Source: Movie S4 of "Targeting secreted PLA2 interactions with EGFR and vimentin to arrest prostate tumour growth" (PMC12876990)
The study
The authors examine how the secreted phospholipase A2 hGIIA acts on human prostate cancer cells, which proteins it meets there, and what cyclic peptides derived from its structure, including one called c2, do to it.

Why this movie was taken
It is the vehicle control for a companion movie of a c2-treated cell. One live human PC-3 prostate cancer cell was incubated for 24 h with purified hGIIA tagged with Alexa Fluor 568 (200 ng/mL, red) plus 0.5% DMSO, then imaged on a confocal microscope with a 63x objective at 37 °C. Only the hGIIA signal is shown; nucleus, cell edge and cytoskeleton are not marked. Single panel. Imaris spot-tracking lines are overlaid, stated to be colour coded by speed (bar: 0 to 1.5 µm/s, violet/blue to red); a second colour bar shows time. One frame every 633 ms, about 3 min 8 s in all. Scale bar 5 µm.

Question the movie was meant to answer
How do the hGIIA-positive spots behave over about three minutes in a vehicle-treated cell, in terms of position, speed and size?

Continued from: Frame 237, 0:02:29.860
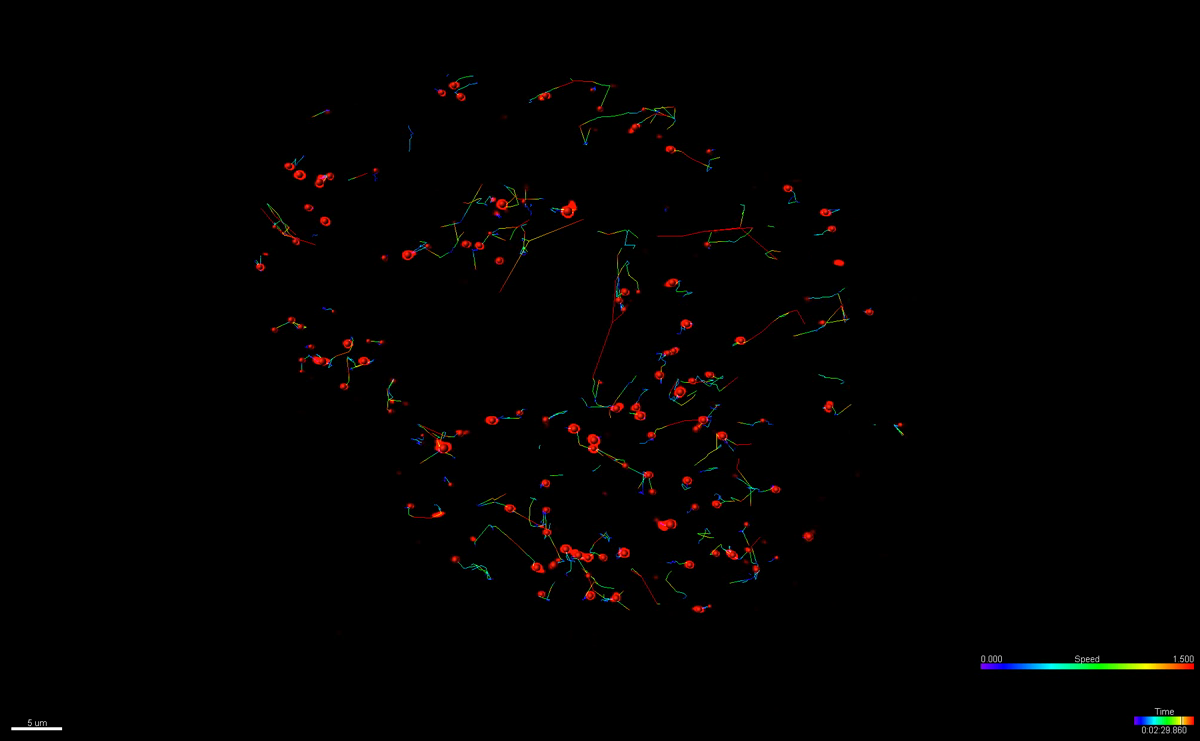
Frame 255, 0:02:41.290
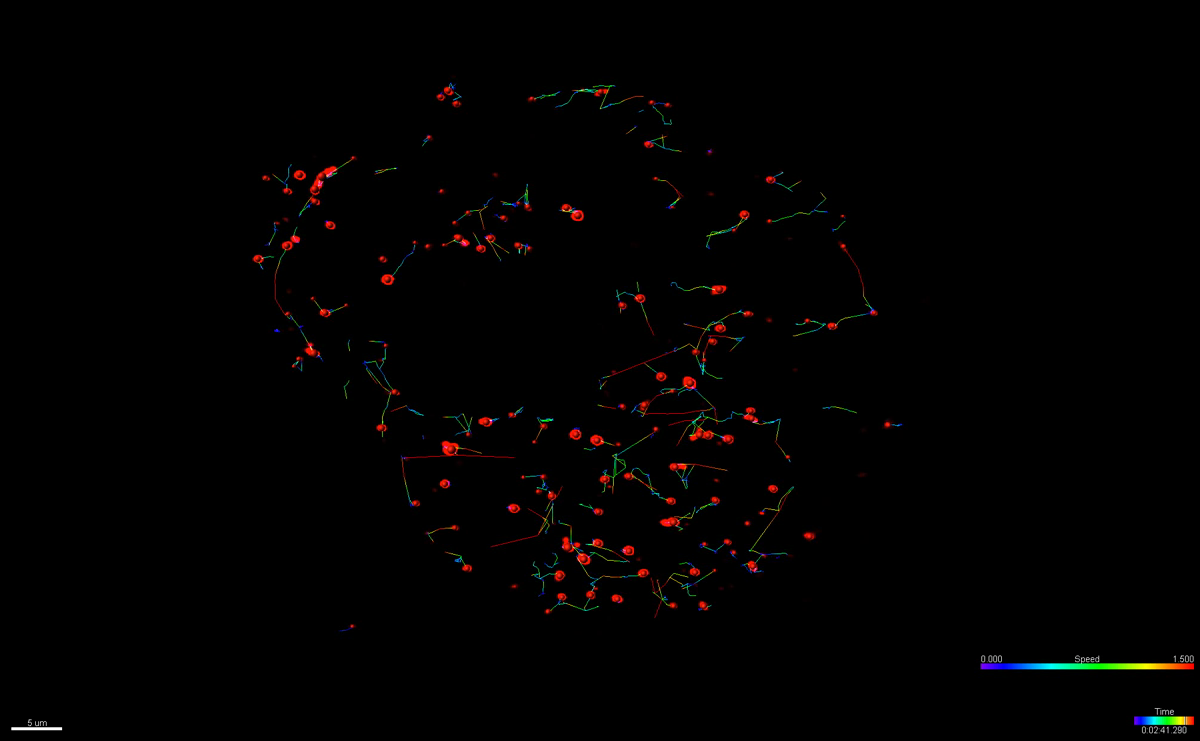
The PC-3 cell sends hGIIA carriers outward from the crowded right flank of the sparse area. One covers about 4 µm in two steps over 10 s: 2.5 µm at roughly 0.6 µm/s, a pause of about 4 s, then the rest more quickly. A neighbour shifts about 3 µm the same way. Carriers at the sparse area's lower edge stay within about 0.5 µm, so selective motor runs on neighbouring microtubules explain this better than bulk flow. Above the right flank, a large carrier pauses, moves about 3 µm outward and slows.

In the lower cell, the row gathers, spreads and gathers again, while the lobed body persists for about 70 s, so both brief contact and stable docking occur. One flank carrier looks larger within the last 2 s; focus or overlap is as likely as fusion.

A faint spot about 13 µm beyond its nearest neighbours barely moves. It may lie in a thin protrusion or be hGIIA outside the cell. The abrupt lines below the sparse area and on the outer flank are probably false links.

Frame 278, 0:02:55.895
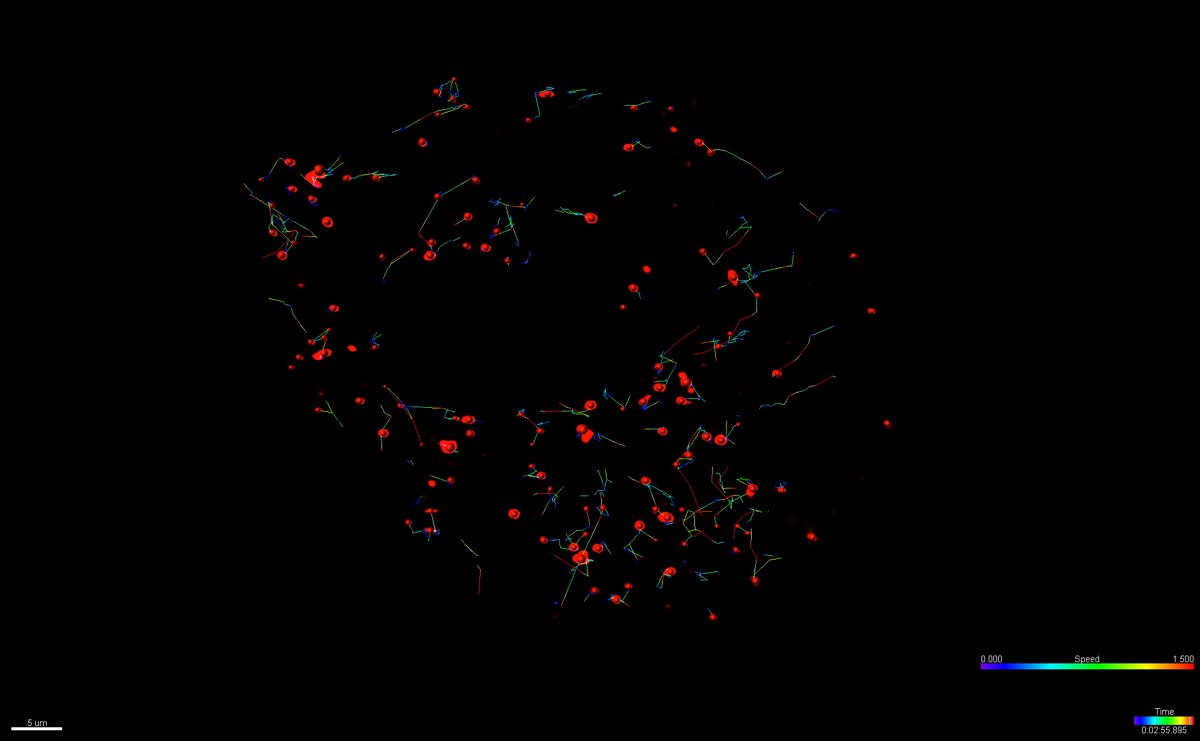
The PC-3 cell releases a parked hGIIA carrier into a fast run along the upper outer margin. After about 10 s nearly still, it covers roughly 6 µm in 4-5 s along a continuous curved track, then slows beside a larger neighbour. Sudden motor engagement on a microtubule near the cell edge fits best.

Above the sparse area, another large carrier drifts about 1.5 µm one way, then returns and overshoots by about 3 µm in 6 s, adding a second candidate for opposing motors on one organelle.

At the sparse area's lower edge, two carriers rest apart for most of the interval until a third appears beside them. Within about 3 s they regroup into a touching cluster, and one probably shifts 3 µm toward the sparse area. The right-flank corner gathers too, but separate bodies remain in both, so docking or crowding is likelier than fusion.

The lobed body in the lower cell persists. The isolated faint spot flickers and is now gone, probably out of focus or below detection.

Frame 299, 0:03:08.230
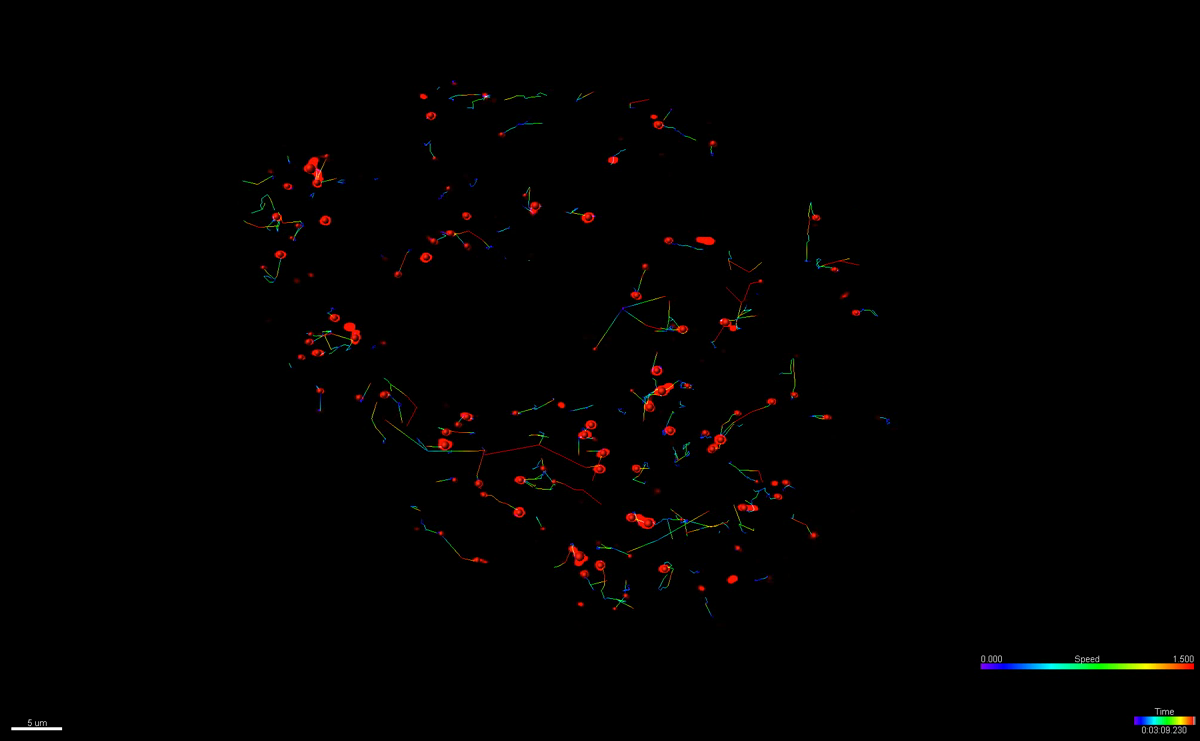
The PC-3 cell ends the movie still mixing parked and moving hGIIA carriers, but with fewer of both visible: about 100 spots are detectable now, against about 140 early on, and long directed runs are roughly half as common per spot. Bleaching or slow loss of focus probably explains the missing spots; whether transport itself is slowing cannot be told. The cell as a whole shows no drift or collapse.

Runs still occur. On the outer flank, a carrier that had hardly moved for about 5 s covers nearly 6 µm in 5 s (about 1 µm/s), then slips back by about 1.5-2 µm, which again fits opposing motors. Another small carrier leaves a stationary large one beyond the right flank and travels outward about 6 µm. A large carrier at the sparse area's right edge shifts by less than 1 µm for 12 s, as if tethered.

Groups keep remodelling. The right-flank corner stays compact, then opens late into a row about 4 µm long, while carriers on the opposite side of the sparse area close up. In the lower cell, a large carrier creeps about 2 µm, then touches a neighbour.

No merger is clear, so this baseline shows reversible contact more convincingly than lasting enlargement. The roughly 15 µm line along the lower edge includes an abrupt jump, probably a false link.

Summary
After 24 h with labelled hGIIA, the PC-3 cell holds the enzyme in well over a hundred discrete carriers, probably endosomes or lysosomes, scattered around a sparse area that may be the nucleus. Most carriers jiggle locally: the median shift in 5 s is only about 0.5-0.7 µm, and 2-4% of carrier positions begin a straight move of more than 3 µm in that time. These directed runs are probably driven by kinesin and dynein on microtubules. The fastest reached about 2 µm/s (0:08, 0:49, 0:57); larger carriers usually ran at about 0.5-1 µm/s, but one reached about 1.8 µm/s (1:02).

Runs, pauses and reversals alternate. One large carrier ran inward along the sparse area's lower edge (1:14-1:22), paused, resumed, reversed by 1:50, then parked until about 2:10. The longest clear run covered about 15 µm outward in 13 s (1:42-1:55). Carriers also left the same place in opposite directions (0:58), which argues against bulk flow.

Groups formed and opened repeatedly, and a docked pair travelled together (1:07-1:15). Two carriers that looked like one round body separated again within seconds (1:10-1:14). A lobed body that closed up by 1:37 persisted past 2:56 without clearly fusing. Parked and moving carriers were both still present at 3:09, but about a quarter fewer spots were visible than at the start, and directed runs were roughly half as frequent per spot.

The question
The movie answers partly. For position, hGIIA spots stay distributed around the sparse area throughout (0:00, 0:42, 1:22, 2:01, 3:09), with local regrouping but no sustained net drift. For speed, most are slow or paused and some run intermittently at about 0.5-2 µm/s (0:08, 0:49, 1:22, 2:56); some abrupt, straight tracks are false links, so the overlay overstates the fastest motion. Runs become rarer in the second half; since visible spots are lost too, bleaching or focus loss may contribute. For size, small and roughly 1 µm spots coexist and the largest stay about the same size from start to end, so there is no progressive enlargement; individual changes can reflect focus or overlap (1:30, 1:50). In the companion c2-treated cell, spots pack closely around a clear oval and directed runs are several times rarer, but spots are lost there as well and it is one cell against one, without compartment markers. An effect of c2 needs more cells.

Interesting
1. Carriers repeatedly use the sparse area's lower edge in both directions (0:42, 1:22-1:50, 2:17), and a second path leads outward from it (1:00-1:07). This could be a stable microtubule bundle curving around the nucleus. Confidence is moderate for a shared path and low for its identity. Image hGIIA with SiR-tubulin and a nuclear dye, then add nocodazole or inhibit dynein.

2. Many carriers stay parked for 10 s or more and then suddenly run (0:53, 2:01-2:10, 2:50). One explanation is a vimentin tether: hGIIA vesicles bound to vimentin are reported to move more slowly (PMC13222947), and perinuclear vimentin helps anchor endolysosomes in other cells (PMC10505911). Motor release or contact with the endoplasmic reticulum would look the same. Confidence is low, because vimentin is not shown. Image fluorescent vimentin with hGIIA and compare pause lengths on and off filaments, and in vimentin-knockout cells.

3. Carriers can stay docked, and even travel as a pair, without clear fusion (1:07-1:15; lobed body from 1:37). This could reflect tethering that seldom proceeds to fusion, or hitchhiking. Confidence is moderate for prolonged contact and low for mechanism, because stacking looks similar. Load two sequential hGIIA colours, image fast volumes for content mixing, and deplete HOPS tethering subunits.

